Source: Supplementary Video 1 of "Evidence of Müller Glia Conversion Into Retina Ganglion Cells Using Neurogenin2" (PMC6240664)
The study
The authors culture Müller glia from the retinas of 7-9-day-old mice, introduce plasmids encoding Neurog2 or Ascl1, and test whether these factors change the identity of the glia, and whether growth factors given beforehand matter.

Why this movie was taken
It is part of the functional tests. The glia were expanded with EGF and FGF2, then nucleofected with a Neurog2-I-DsRed plasmid; transfected and non-transfected cells share the field. About two weeks later (the paper gives 13 days, 15 days and 2-3 weeks in different places) the culture was loaded with the calcium dye Oregon Green BAPTA-1, shown in greyscale (brighter when calcium rises). The DsRed label is not shown, and no arrows mark the transfected cells. Single panel. Stated acquisition: 600 frames, 10 ms exposure, no interval (about 6 s); the file has 601 frames, about half distinct, so time per frame is uncertain. No clock or scale bar.

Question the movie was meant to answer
Does calcium fluorescence change over time in individual cells, in which cells, and how quickly?

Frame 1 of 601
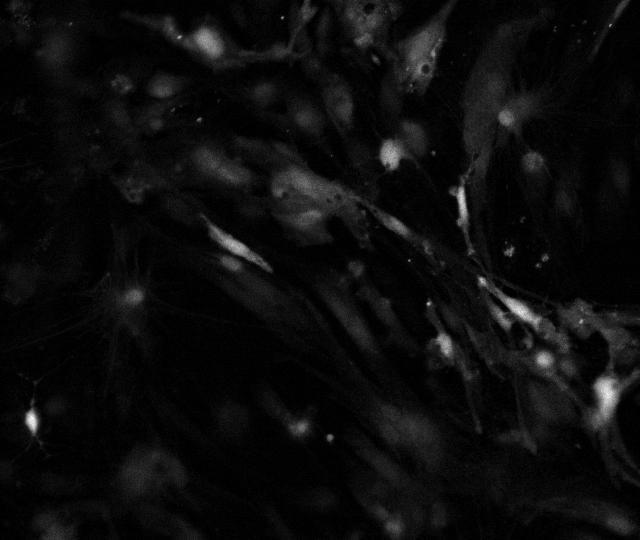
This culture mixes Müller glia, the radial support cells of the retina, with sister cells that received Neurog2, a proneural bHLH transcription factor that can switch on neuronal genes. The test is functional: has any cell acquired neuron-like calcium signalling? In neurons generally, action potentials open voltage-gated calcium channels, so somatic calcium jumps within milliseconds and decays over hundreds of milliseconds to seconds as pumps and exchangers clear it. Glial calcium usually rises more slowly, often through IP3-driven release from the endoplasmic reticulum; in Müller glia of the developing mouse retina, transients last about 3-5 s (PMC4566075).

The population is already heterogeneous in form. Broad, flat, dim cells lie in aligned sheets, as expected of spread glia, and two star-shaped cells send out many fine straight processes. Among them sit bright spindle-shaped cells, compact rounded somata with thin processes, and a small bright branched cell in open space. The slender, compact shapes are compatible with neuronal conversion, but without DsRed none can be called transfected.

Oregon Green BAPTA-1 fills the cells, but a single frame cannot reveal activity: a compact soma may look bright because it is thick or well loaded, as well as because its calcium is high. This frame therefore provides each cell's starting level, against which only changes over time will count.

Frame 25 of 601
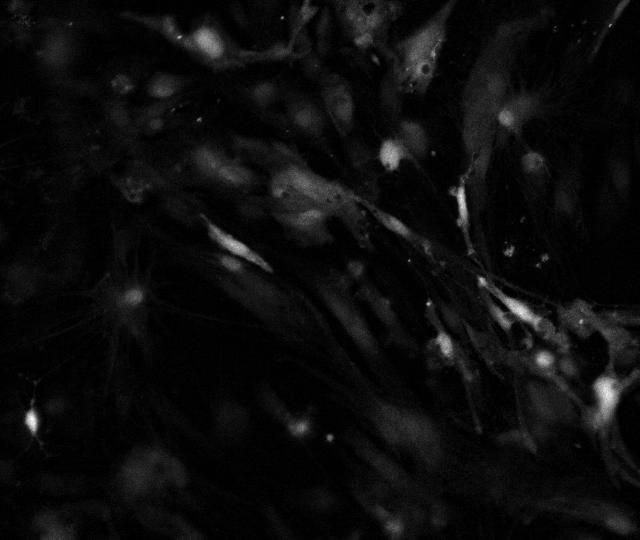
Most cells hold calcium steady over this stretch. The compact rounded soma and its processes, the bright spindle cells, the small branched cell and most of the broad flat glia keep their starting Oregon Green BAPTA-1 levels, and no cell shows the abrupt rise expected of a neuronal calcium spike. Balanced leak, entry, extrusion and store uptake would produce this. The exception is in the crowded strand, where a slender process leading from a pair of round somata to the large bright cell brightens gradually by about 6%, too slow for a spike and more like store release or gradual entry.

The bright cells' stability makes it less likely that they were caught at the peak of a brief transient, and favours dye loading, cell thickness or a sustained calcium level. This dye binds calcium tightly, so it fluoresces appreciably even at low concentrations.

At the stated rate this interval is only about a quarter of a second, so the quiet cells could still fire infrequently.

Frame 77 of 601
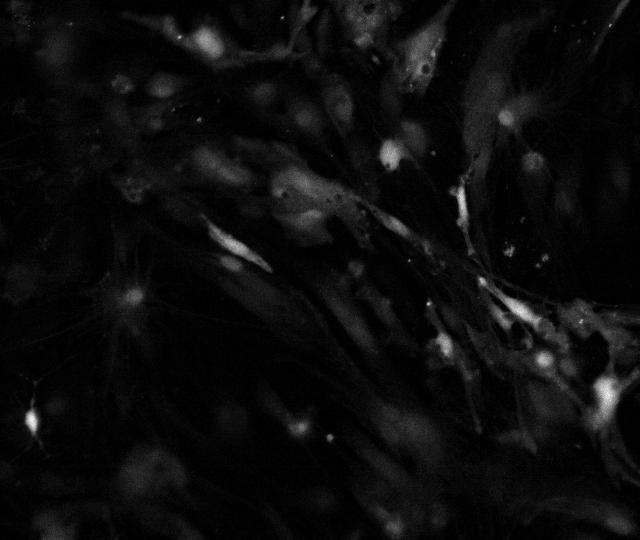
A small pale round soma in the crowded strand raises calcium slowly, its Oregon Green BAPTA-1 signal climbing smoothly by about 6%, while the brighter round soma beside it gains about 1%. The slender process leading from the pair stays at its raised level. Such a gradual climb over half a second at the stated rate is unlike a spike, which would jump at once; probably calcium is leaking from stores or entering slowly, as glia often do, although the cell's identity is unknown.

The compact soma and its thin processes, the spindle cells, the small branched cell and the large bright cell are steady. These bright cells have not begun to dim, which further weakens the idea that they were caught in the decay of a brief spike, although a high-affinity dye can prolong such decays. Any neuron-like cells among them are probably silent between events or not spontaneously active; a very small transient could still hide in the noise.

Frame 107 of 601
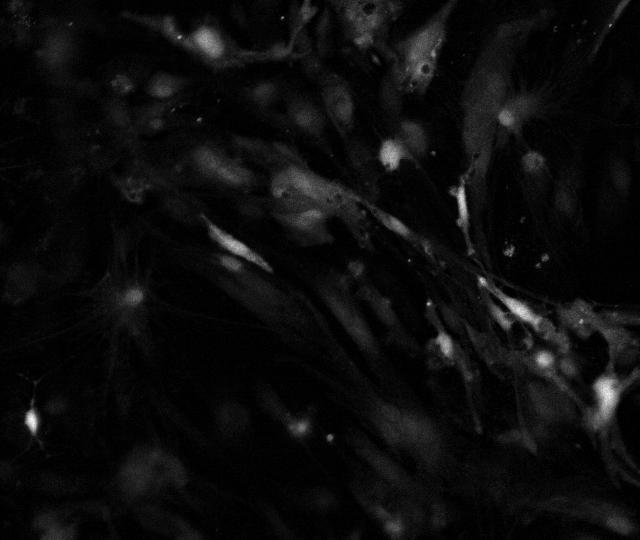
Slow calcium changes continue in single cells while fast signalling is absent. In the crowded strand the pale round soma reaches about 10% above its starting Oregon Green BAPTA-1 level, its bright round neighbour still creeps upward, and far away a patch of cytoplasm beside a granular cell begins its own rise of a few per cent. Those distant changes have no visible front between them, so they look like independent local signals rather than a wave carried by gap junctions or released ATP, routes known to spread calcium signals in glia elsewhere. The neighbouring round somata may influence each other, but timing alone cannot show it.

The compact soma, its processes and its paler neighbour stay steady, as do the spindle cells and the small branched cell. At the stated rate about one second has passed, so spontaneous firing several times a second, with rises large enough to see, now looks unlikely in these cells. Quiet cells could still be excitable: a converted neuron with few inputs may need depolarisation or transmitter to respond.

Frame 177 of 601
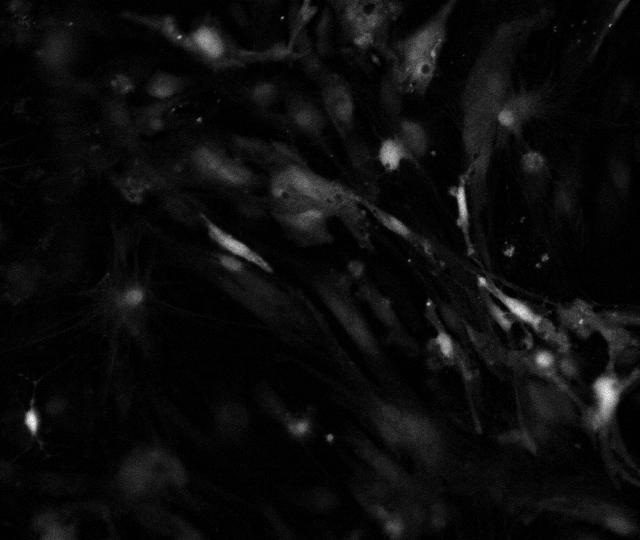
The slow signals in the crowded strand now diverge between neighbours. The pale round soma has passed its peak and begins clearing calcium, and the slender process fades by about 6%, while the bright round soma keeps rising and the flat cell body around it gains about 5%. Opposite changes in touching cells cannot come from focus or lamp drift, which would move them together, so each is probably handling its own calcium. The slow rise and slower fall suggest store release or gradual entry followed by pumping, not spikes.

The compact soma and its processes are steady; the small dye-free spot near its edge has been there from the start and may be a vacuole, like the dark round holes in some broader cells. The spindle cell bodies, the large bright cell and the small branched cell are steady too.

At the stated rate, the compact cell has been quiet for about 1.8 seconds, long enough for many single-spike transients to decay substantially, so its brightness is not a fading spike.

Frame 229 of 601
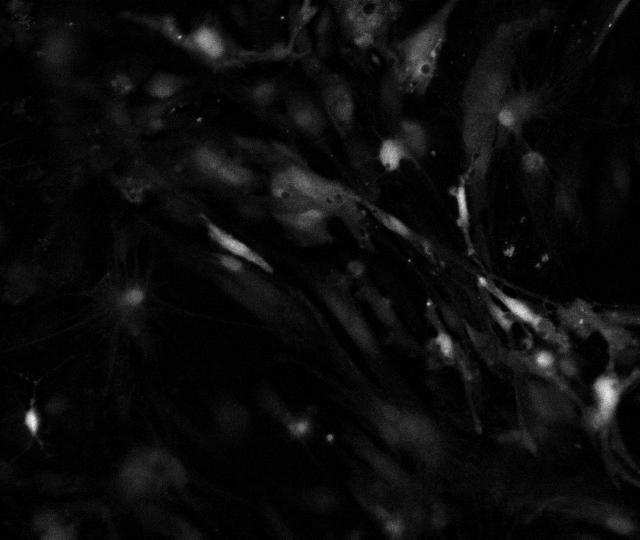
The round soma of the crowded strand and the flat cell body around it are in the steep part of a slow calcium rise: the flat part gains about 13% in Oregon Green BAPTA-1 signal and the soma about 3%. A thin process of another flat cell brightens by a similar amount, while the pale round soma next door keeps clearing. These smooth changes over half a second at the stated rate fit slow store release or entry better than spiking, and their different timing argues against a common trigger.

The compact soma drifts up by about 1%, without a step and without any rise in its fine processes, so there is no sign of a spike. Its processes support a branched cell shape, but shape can change before a cell acquires the channels and synaptic inputs needed for firing. The spindle cells, the large bright cell and the small branched cell are steady.

At the stated rate the compact cell has now been silent for about 2.3 seconds, so repeated large spikes at around one per second become less likely in it.

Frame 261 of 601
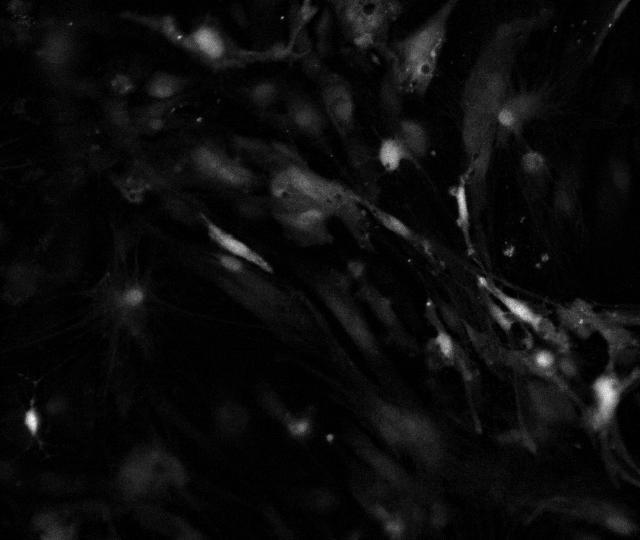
The round soma's slow calcium rise is levelling off, about 10% above its starting Oregon Green BAPTA-1 signal, and the flat cell body around it is at its peak. Next to them the pale round soma and the slender process go on clearing, by about 3-5%. So two touching somata run slow transients out of phase: one reaches its top as the other falls back. That is the pattern of separate slow signals in neighbouring cells, though a delayed signal from one to the other cannot be excluded.

None of this is spike-like. The compact soma and its processes, the spindle cells, the large bright cell and the small branched cell stay steady. Slow calcium activity therefore already separates active from silent cells here, but the fast signal expected of a neuron has not appeared. Any converted cells may still lack enough channels or excitatory input to fire unprompted, or may fire too rarely or weakly to be seen in about 2.6 seconds at the stated rate.

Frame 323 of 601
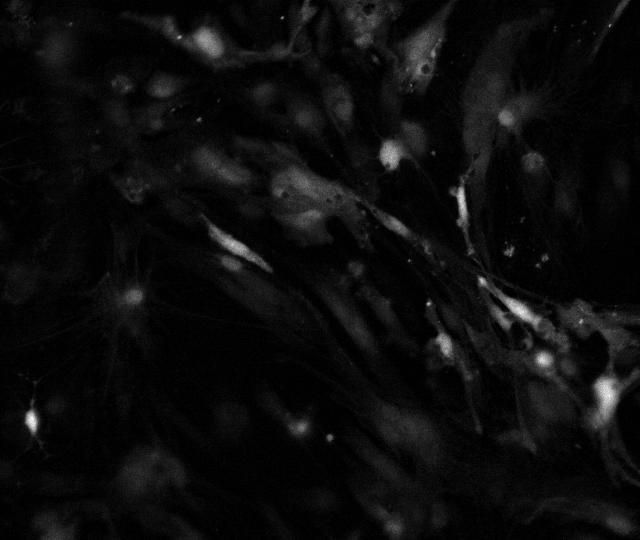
The round soma of the crowded strand now holds its raised calcium on a plateau, while the flat cell body around it has passed its peak and lost about 9% of its Oregon Green BAPTA-1 signal. The pale round soma keeps clearing and is now below where it began. Since soma and surrounding cytoplasm part company, either they belong to different cells or the thin part extrudes calcium faster than the thick one; the dye cannot tell which.

The compact soma, its processes, the spindle cells, the large bright cell and the small branched cell are steady. A single-wavelength dye shows only that their level is constant, not that it is low. If stress keeps calcium high in the brightest cells, Oregon Green BAPTA-1 could be close to saturation and further rises would barely register. Dimmer cells are less likely to be limited in this way, and several of them have indeed shown slow changes.

At the stated rate, about 3.2 seconds have passed without a spike.

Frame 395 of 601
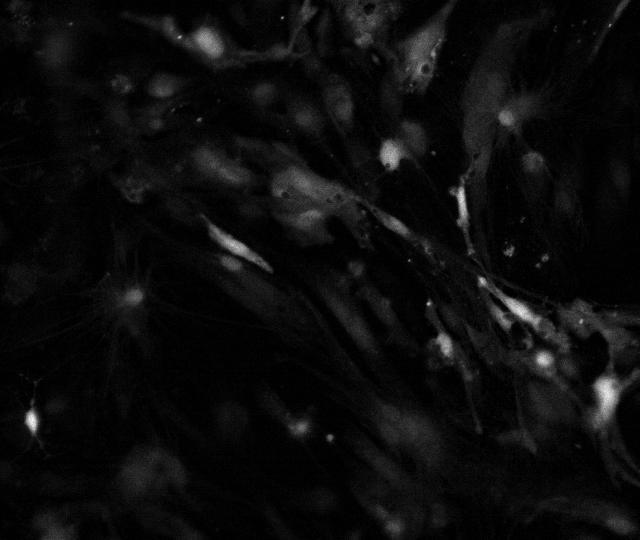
New slow calcium rises begin far from the crowded strand. The tapering end of a broad vacuolated cell gains about 17% in Oregon Green BAPTA-1 signal, and the large smooth flat cell beside a star-shaped cell gains about 5%, both climbing gradually rather than jumping. Flat, spread shape and slow course are what glia would be expected to show, probably through store release, although neither cell is identified. In the strand, the pale round soma and the flat cell body are still clearing, and the round soma holds its plateau.

The compact soma and its paler neighbour do not change beyond a per cent or two, and the spindle cells, large bright cell and small branched cell are steady. If the dye was loaded as its usual membrane-permeant ester, badly damaged cells would tend to lose it, so the brightest cells probably have intact membranes, with strong loading, thickness or a moderately raised calcium level.

At the stated rate, about 3.9 seconds have passed without fast spiking.

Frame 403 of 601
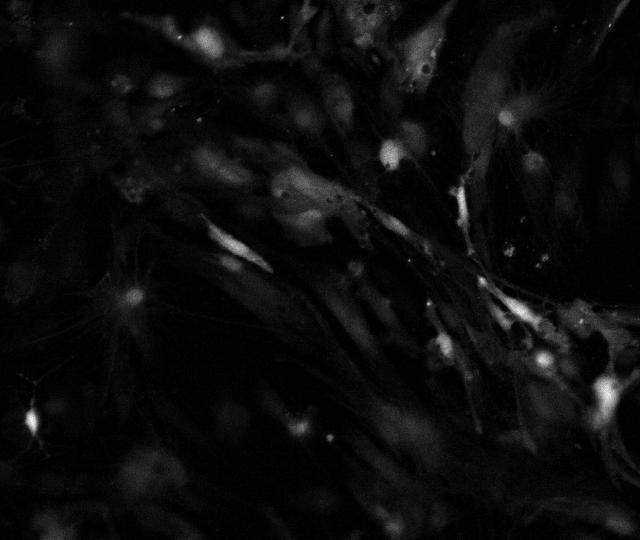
The tapering end of the vacuolated cell continues its slow calcium rise, gaining another 4-5% in Oregon Green BAPTA-1 signal, while no cell fires in this very short interval of about 80 milliseconds at the stated rate. The interval is too brief to follow a glial transient from start to finish, but long enough to show the onset of a neuronal spike, because calcium entering through voltage-gated channels typically raises a soma's signal within milliseconds to tens of milliseconds.

No such step appears in the compact soma, the spindle cells, the round soma and large bright cell of the crowded strand, or the small branched cell. The compact soma's processes also stay level, so there is no sign of calcium entering them or spreading between them and the cell body.

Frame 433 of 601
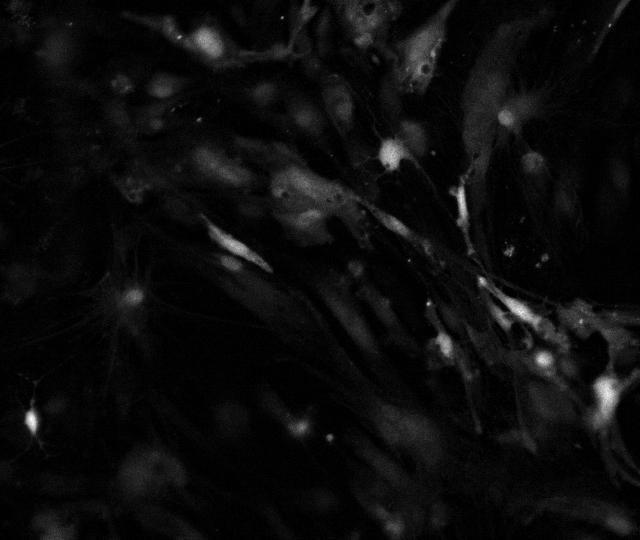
The compact cell fires its first calcium event. Its soma jumps by about 14% in Oregon Green BAPTA-1 signal, and its upper, side, lower and long processes light up with it, the long one roughly doubling above background. Most of the rise comes between two successive frames examined, 20 milliseconds or less at the stated rate, far faster than typical IP3-driven release in glia. It fits a regenerative voltage change that opens calcium channels over the whole cell, though voltage was not recorded. Thin processes have much membrane for their volume, so the same entry raises their calcium proportionally more.

A few per cent of slow rise in the soma precedes the jump by a few tens of milliseconds, perhaps calcium entering during a depolarisation that approached threshold.

No other cell steps. The paler neighbour's gain of about 2% is probably light from the active cell or its branches crossing it. The vacuolated cell's end and the smooth flat cell reach the top of their slow rises around now, a contrast between two kinds of signal in one field. Neurog2 status remains unknown.

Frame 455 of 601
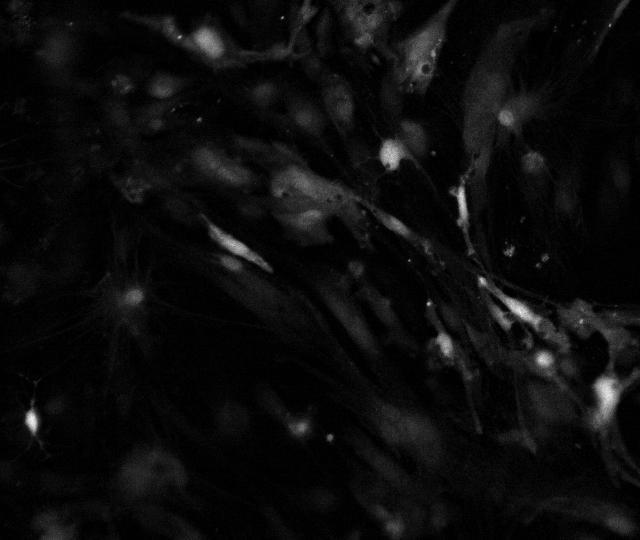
The compact cell is clearing calcium, fastest where it is thin. Over about 0.2 seconds at the stated rate, the long process and the shoulder where it leaves the soma lose about a third of their rise, while the soma loses less than a tenth and its centre hardly changes. A fast rise and slower recovery fit a brief opening of calcium channels followed by removal, rather than a sustained leak.

The same geometry that favoured a large proportional rise in the thin processes also speeds their recovery: pumps and exchangers in the membrane serve little volume there. The bulky soma should clear more slowly, and calcium buffering by the dye probably prolongs its signal.

The paler neighbour and the spindle cells of the crowded strand show no event of their own, so the fast signal stays confined to this cell. Elsewhere the vacuolated cell's end and the smooth flat cell have passed their slow peaks and begin to decline. Whether the soma recovers, and whether the cell fires again, remain open.

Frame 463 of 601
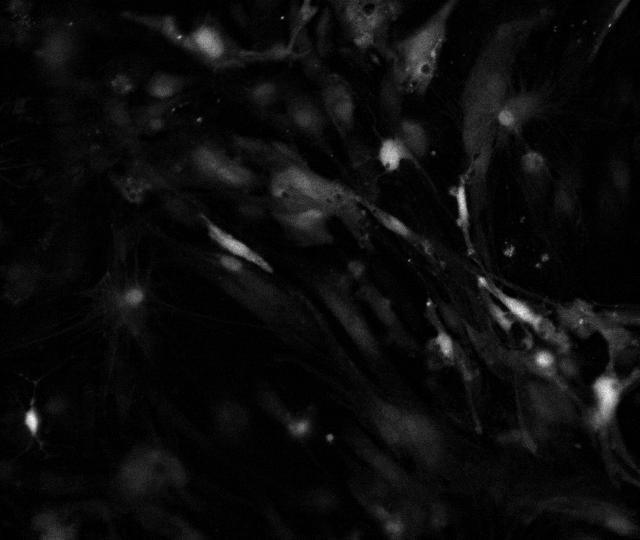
The compact cell is still in recovery and has not fired again. Its shoulder, upper process and soma all edge downward over these 80 milliseconds at the stated rate, continuing the same smooth decline, while the centre of the soma holds almost all of its gain. Calcium there is farthest from the membrane pumps, and the nucleus probably fills much of that space. In hippocampal neurons calcium crosses the nuclear envelope freely (PMC1950097), so distance and volume are more likely than a barrier to explain the delay; bound dye may add to it.

About 0.3 seconds after the rise, neither the paler neighbour nor the spindle cells and round soma of the crowded strand have responded. Fast synaptic transmission would normally act within milliseconds, so the event has evoked no visible calcium spike in them, although subthreshold inputs would go unseen. A single isolated event so far fits sparse firing better than a burst.

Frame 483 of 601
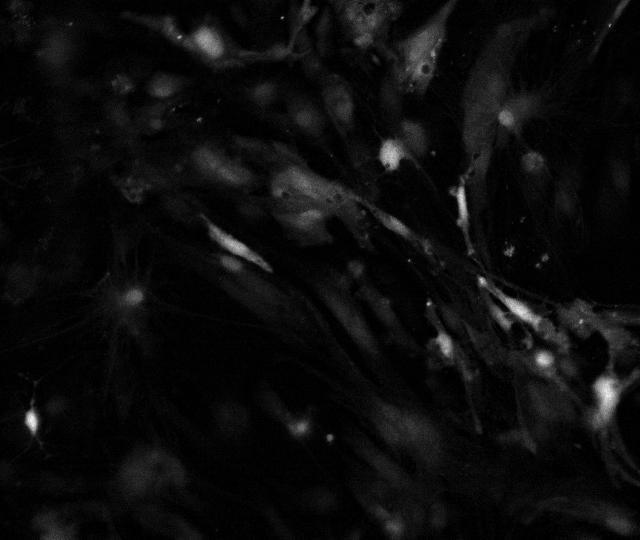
The compact cell is still recovering from its single event, and nothing has triggered a second one. Its long process and shoulder have now lost more than half of their rise and the fine upper process more still, whereas the soma has given back only about a sixth. Thin parts thus clear first, as expected where pumps serve little volume.

At the stated rate, about half a second has passed since the rise. A neuron's refractory period usually lasts only milliseconds, so refractoriness alone is unlikely to explain this silence. More probably the cell lacks further excitatory drive. Calcium entry can also open potassium channels that hold many neurons below threshold for hundreds of milliseconds, but without a voltage recording that is a guess.

The paler neighbour, the spindle cells and the round soma show no follower event. The vacuolated cell's end and the smooth flat cell keep declining from their slow peaks.

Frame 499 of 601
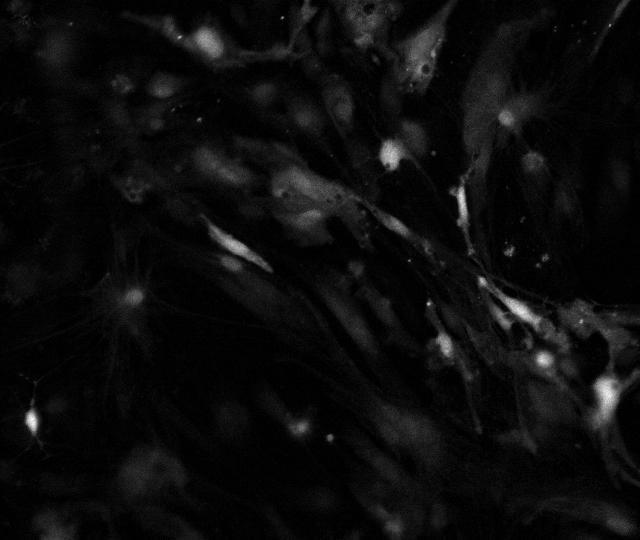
The compact cell has cleared most of the calcium from its thin parts and has not fired again. About 0.7 seconds after the rise, at the stated rate, the long process and shoulder have lost roughly two thirds of their gain and the upper process nearly all, but the soma has lost only about a fifth. The cell body therefore keeps a record of the event long after the branches have largely reset.

The whole event helps to narrow its cause. Input at a single synapse would normally raise calcium locally, whereas this rise reached soma and several branches together and then faded without a second step. That favours one regenerative event carried by membrane voltage, either a sodium action potential or a calcium spike; the dye cannot tell these apart. What triggered it is unknown.

The round soma, spindle cells and large bright cell of the crowded strand remain steady, as does the paler neighbour, while the vacuolated cell's slow signal continues to fall.

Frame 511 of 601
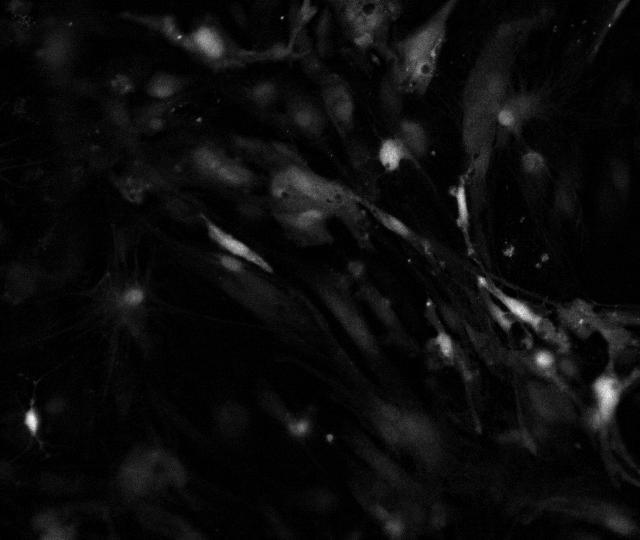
The compact cell has not returned to its starting state: its soma still holds about 10% more Oregon Green BAPTA-1 signal than before the event, although its shoulder has lost about three quarters of its rise and its upper process is near baseline. The long process keeps about a third of its gain. Most of the somatic excess sits in the centre, so calcium, or calcium still bound to dye, lingers where clearance paths are longest. Another event now would start from a raised level.

The recovery of soma and shoulder has also stopped by the end of this 120-millisecond interval, at the stated rate. The round soma, spindle cells and large bright cell of the crowded strand hold steady, as does the paler neighbour. About 0.8 seconds after the rise, no visible partner has fired with this cell, which makes a shared network burst less likely as its trigger. Intrinsic depolarisation is possible, as is input from a cell outside the field or one whose rise was too small to see.

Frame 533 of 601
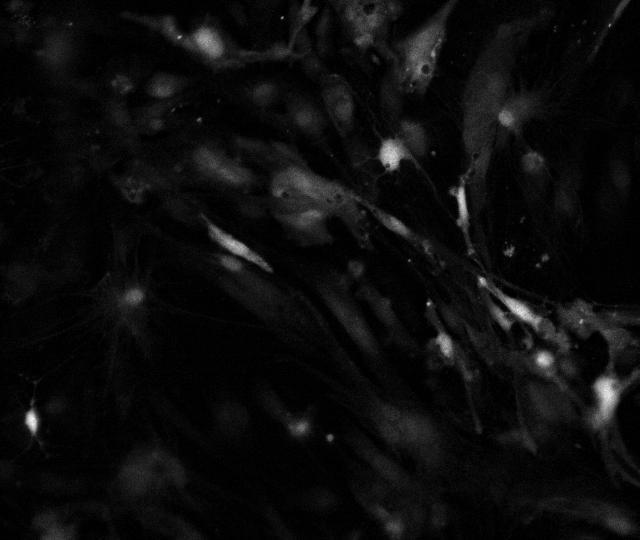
The compact cell fires again. Soma and shoulder first creep upward for about 0.2 seconds at the stated rate, reversing their recovery; then calcium jumps in the soma and the upper, side, lower and long processes together, between two successive frames examined, 20 milliseconds or less. The soma gains about 8% in that step, landing on top of what remained from the first event about one second earlier.

A slow climb followed by an abrupt jump resembles depolarisation creeping to threshold, as happens in pacemaking neurons between spikes (PMC8456572), though gradually summing input could do the same. The repetition strengthens the case for a regenerative voltage event and makes a one-off injury discharge less likely.

The paler neighbour and spindle cells do not step. In the crowded strand a small knob near a fine process brightens by about 40% over several frames, starting before the jump; that slower course suggests a separate local signal or a small movement into focus. The compact cell's Neurog2 status is still unshown.

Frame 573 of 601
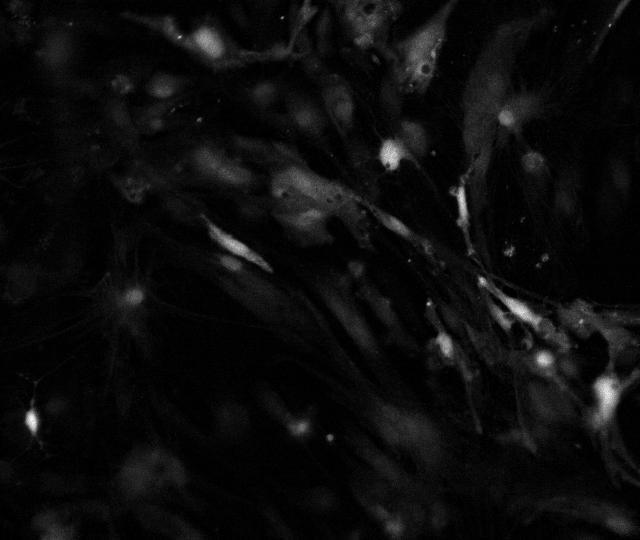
The compact cell is clearing the calcium from its second event, again fastest in its thin parts. Over about 0.4 seconds at the stated rate, the long process and shoulder lose most of the new rise, while the soma gives back only about a third of the second step and still stands about 20% above its starting Oregon Green BAPTA-1 level. No further rise interrupts the decline, so calcium entry probably stops soon after each event while pumps, exchangers and uptake into stores bring the level down.

Because the soma had not recovered from the first event, the second has stacked on top of it. At this spacing the cell body sums successive events, whereas the branches nearly reset between them. In neurons generally, such lasting somatic and nuclear calcium can inform gene expression, but nothing here tests that.

The paler neighbour and spindle bodies show no follower. A faint flat area beside one spindle cell begins to brighten slowly, and the knob in the crowded strand stays bright.

